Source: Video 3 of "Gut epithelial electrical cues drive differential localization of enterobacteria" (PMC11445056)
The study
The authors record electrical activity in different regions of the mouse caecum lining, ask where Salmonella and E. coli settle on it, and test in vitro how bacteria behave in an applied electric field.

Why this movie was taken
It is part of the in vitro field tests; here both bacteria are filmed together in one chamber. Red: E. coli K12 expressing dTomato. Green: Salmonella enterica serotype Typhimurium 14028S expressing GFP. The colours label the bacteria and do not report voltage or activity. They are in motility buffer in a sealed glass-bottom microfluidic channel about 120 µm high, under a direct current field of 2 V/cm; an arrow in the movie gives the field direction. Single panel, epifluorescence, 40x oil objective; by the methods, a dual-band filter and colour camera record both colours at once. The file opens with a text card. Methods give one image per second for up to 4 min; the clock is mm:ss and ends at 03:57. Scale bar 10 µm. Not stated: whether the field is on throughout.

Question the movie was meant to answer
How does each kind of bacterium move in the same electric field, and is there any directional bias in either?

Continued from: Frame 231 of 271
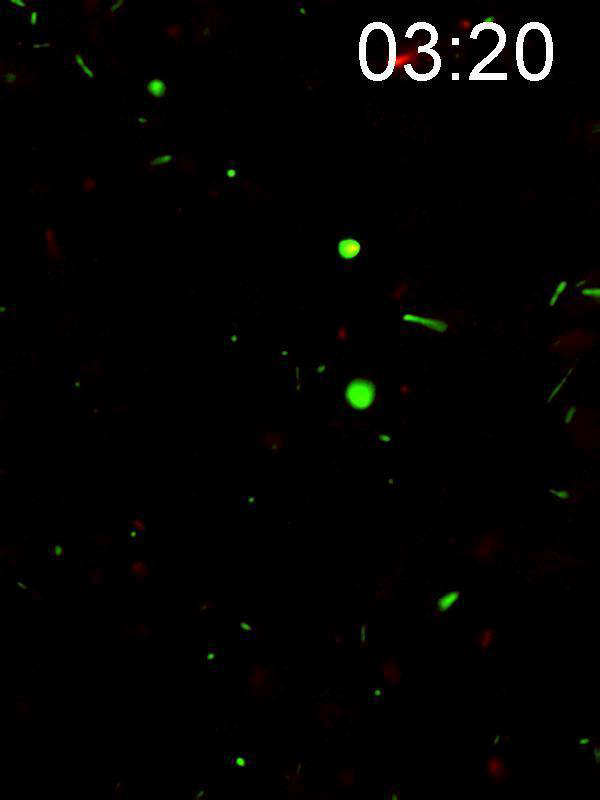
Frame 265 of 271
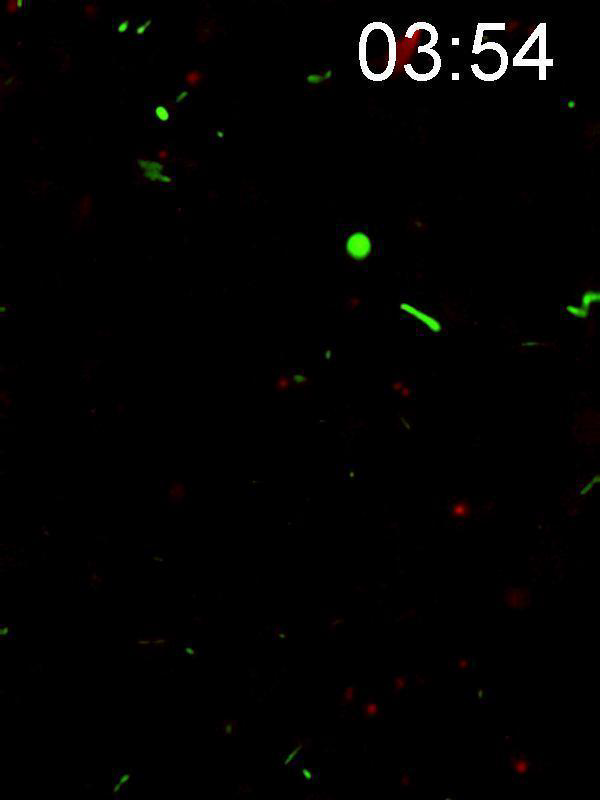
With the field still off, neither species regains a common heading, so there is no sign that the cells keep a memory of the last polarity. The long Salmonella that halted near 03:01 appears to stay within a fraction of its length from 03:20 to 03:54, while its axis swings and its ends blur in turn. A long E. coli behind the clock and others lower in the channel also turn or jitter with little net progress. Thermal rotation could explain this, though weak flagellar torque or loose attachment remains possible.

A few Salmonella do seem to move independently. Similar bright rods at 03:37, 03:43 and 03:48 could be one swimmer changing course, or separate cells crossing the focal plane. The large rounded body I noted at 03:20 is gone by 03:26, so it was probably not a fixed clump. The second bright Salmonella that halted at 03:01 is mostly round but shows as an oval at 03:34, so it is probably a rod standing nearly on end and tilting. Some motility thus probably persists, but directional migration appears to need the field.

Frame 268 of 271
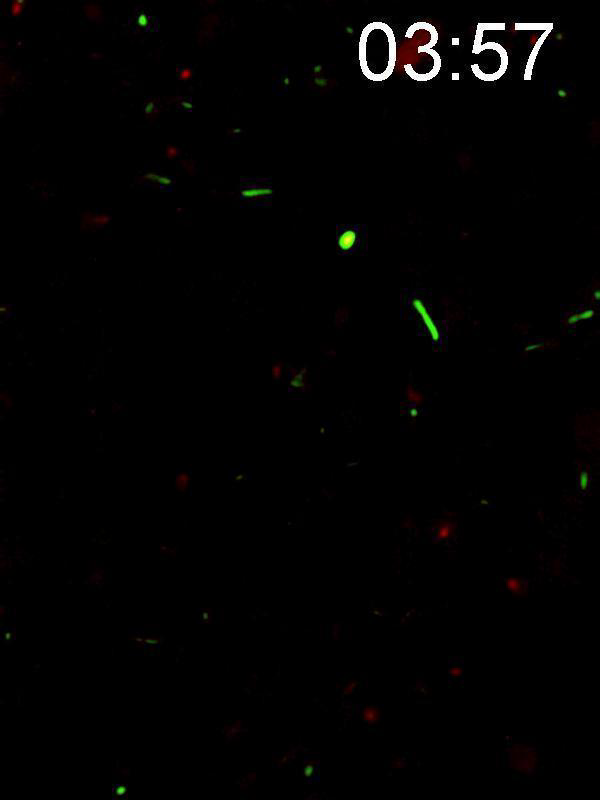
Salmonella retain some self-propulsion without the field, but neither species shows a shared heading in these last three seconds. One Salmonella leaves a loose group after 03:55 and covers about one and a half body lengths between 03:56 and 03:57, roughly 7 µm/s. It stays roughly aligned with its path while neighbours only jitter, so it is probably swimming rather than riding a flow. E. coli shift slightly in mixed directions, and the long Salmonella swings by roughly 30° almost in place.

The central Salmonella narrows again to an oval while barely moving, as expected of a tilting rod. A second round Salmonella appears on one side of it at 03:55 and the other at 03:56, perhaps a single fast cell passing it.

Taken together, opposite drift that appeared, reversed and ceased with the field arrow supports a species-specific directional bias. Electrokinetics remains the simplest explanation, but surviving motility means flagella cannot be ruled out; testing free, non-flagellated or killed cells would help separate the two.

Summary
Two enteric bacteria, E. coli and Salmonella, share one channel, fluid and current, so differences between them should reflect the cells themselves. From 00:00 to 01:00, with no arrow shown and the field probably off, cells turn, tilt and wander diffusively, with average drift of about 0.1 µm/s or less and no sorting by species. When the arrow appears at 01:01, free E. coli move toward the anode at about 6 µm/s and free Salmonella toward the cathode at about 4 µm/s. The traffic continues until the arrow flips at 02:01; both species then reverse within about a second, keeping their electrode preferences and nearly the same speeds. Migration stops at about 03:01, as the arrow disappears. Afterwards most cells jitter or pivot, though a few Salmonella probably swim.

Cells travel steadily while their bodies rotate, and show no visible adaptation. Negatively charged E. coli pulled to the anode by electrophoresis, with electroosmotic flow outweighing a weaker pull on Salmonella, fits this motion. It is not proven, and its size is a problem: for pure surface-charge drift at 2 V/cm, a 10 µm/s difference needs zeta potentials some 70 mV apart. Steered or flagella-dependent movement remains possible.

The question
The movie clearly shows a bias in both species: free E. coli go to the anode and Salmonella to the cathode. Frames 92–95 show onset, 95–129 persistence, 151–163 reversal and 211–214 the stop; frames 31–91 supply a probable field-free baseline. Neighbours moving oppositely rule out uniform flow alone, and one bright Salmonella or bundle reverses in view, which rules out a fixed leak or tilt. In companion movies each species alone heads for the same electrode as here, so the mixture is not the cause. Many Salmonella stay put, and field timing is inferred from the arrow. How they move is answered only partly: drift is steady and largely independent of body orientation, but active galvanotaxis is not separated from passive electrokinetics. It also cannot show what happens on the gut lining.

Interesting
1. Within each species nearly all free cells share one speed, most within about 10%, unlike independent swimmers. Surface charge could set it: K-12 lacks O-antigen (PMC10578602), and shortening O-antigen made Salmonella Enteritidis more negative, but by only 9 mV (PMC12631911). Companion controls complicate the passive account: beads drift cathodeward at only about 0.4 µm/s, and flagellin mutants (fliC/fljB) show no drift, although bead charge is unknown and those mutants lie crowded on the glass. I am confident of the motion, unsure of the cause. Measured zeta potentials, O-antigen mutants, and free killed or flagella-less cells would test it.

2. Both species include unusually long rods, which migrate in the same direction and at the same speed as shorter relatives; speed shows no correlation with length. That is expected for electrophoresis when the charged layer is thin. Some long rods may be joined cells, which a membrane stain would settle.

3. Salmonella in view hold near 60 until the reversal, then fall to about 20 by the time the field goes off, while E. coli do not fall in step. Reversed transport may have drained a limited supply of free Salmonella, though focal drift could contribute. The hazy attached material dims steadily from the first minute, before any field, so bleaching or focus explains it better than field-driven detachment. My confidence is moderate; depth stacks and a field-free control of equal duration would distinguish these.

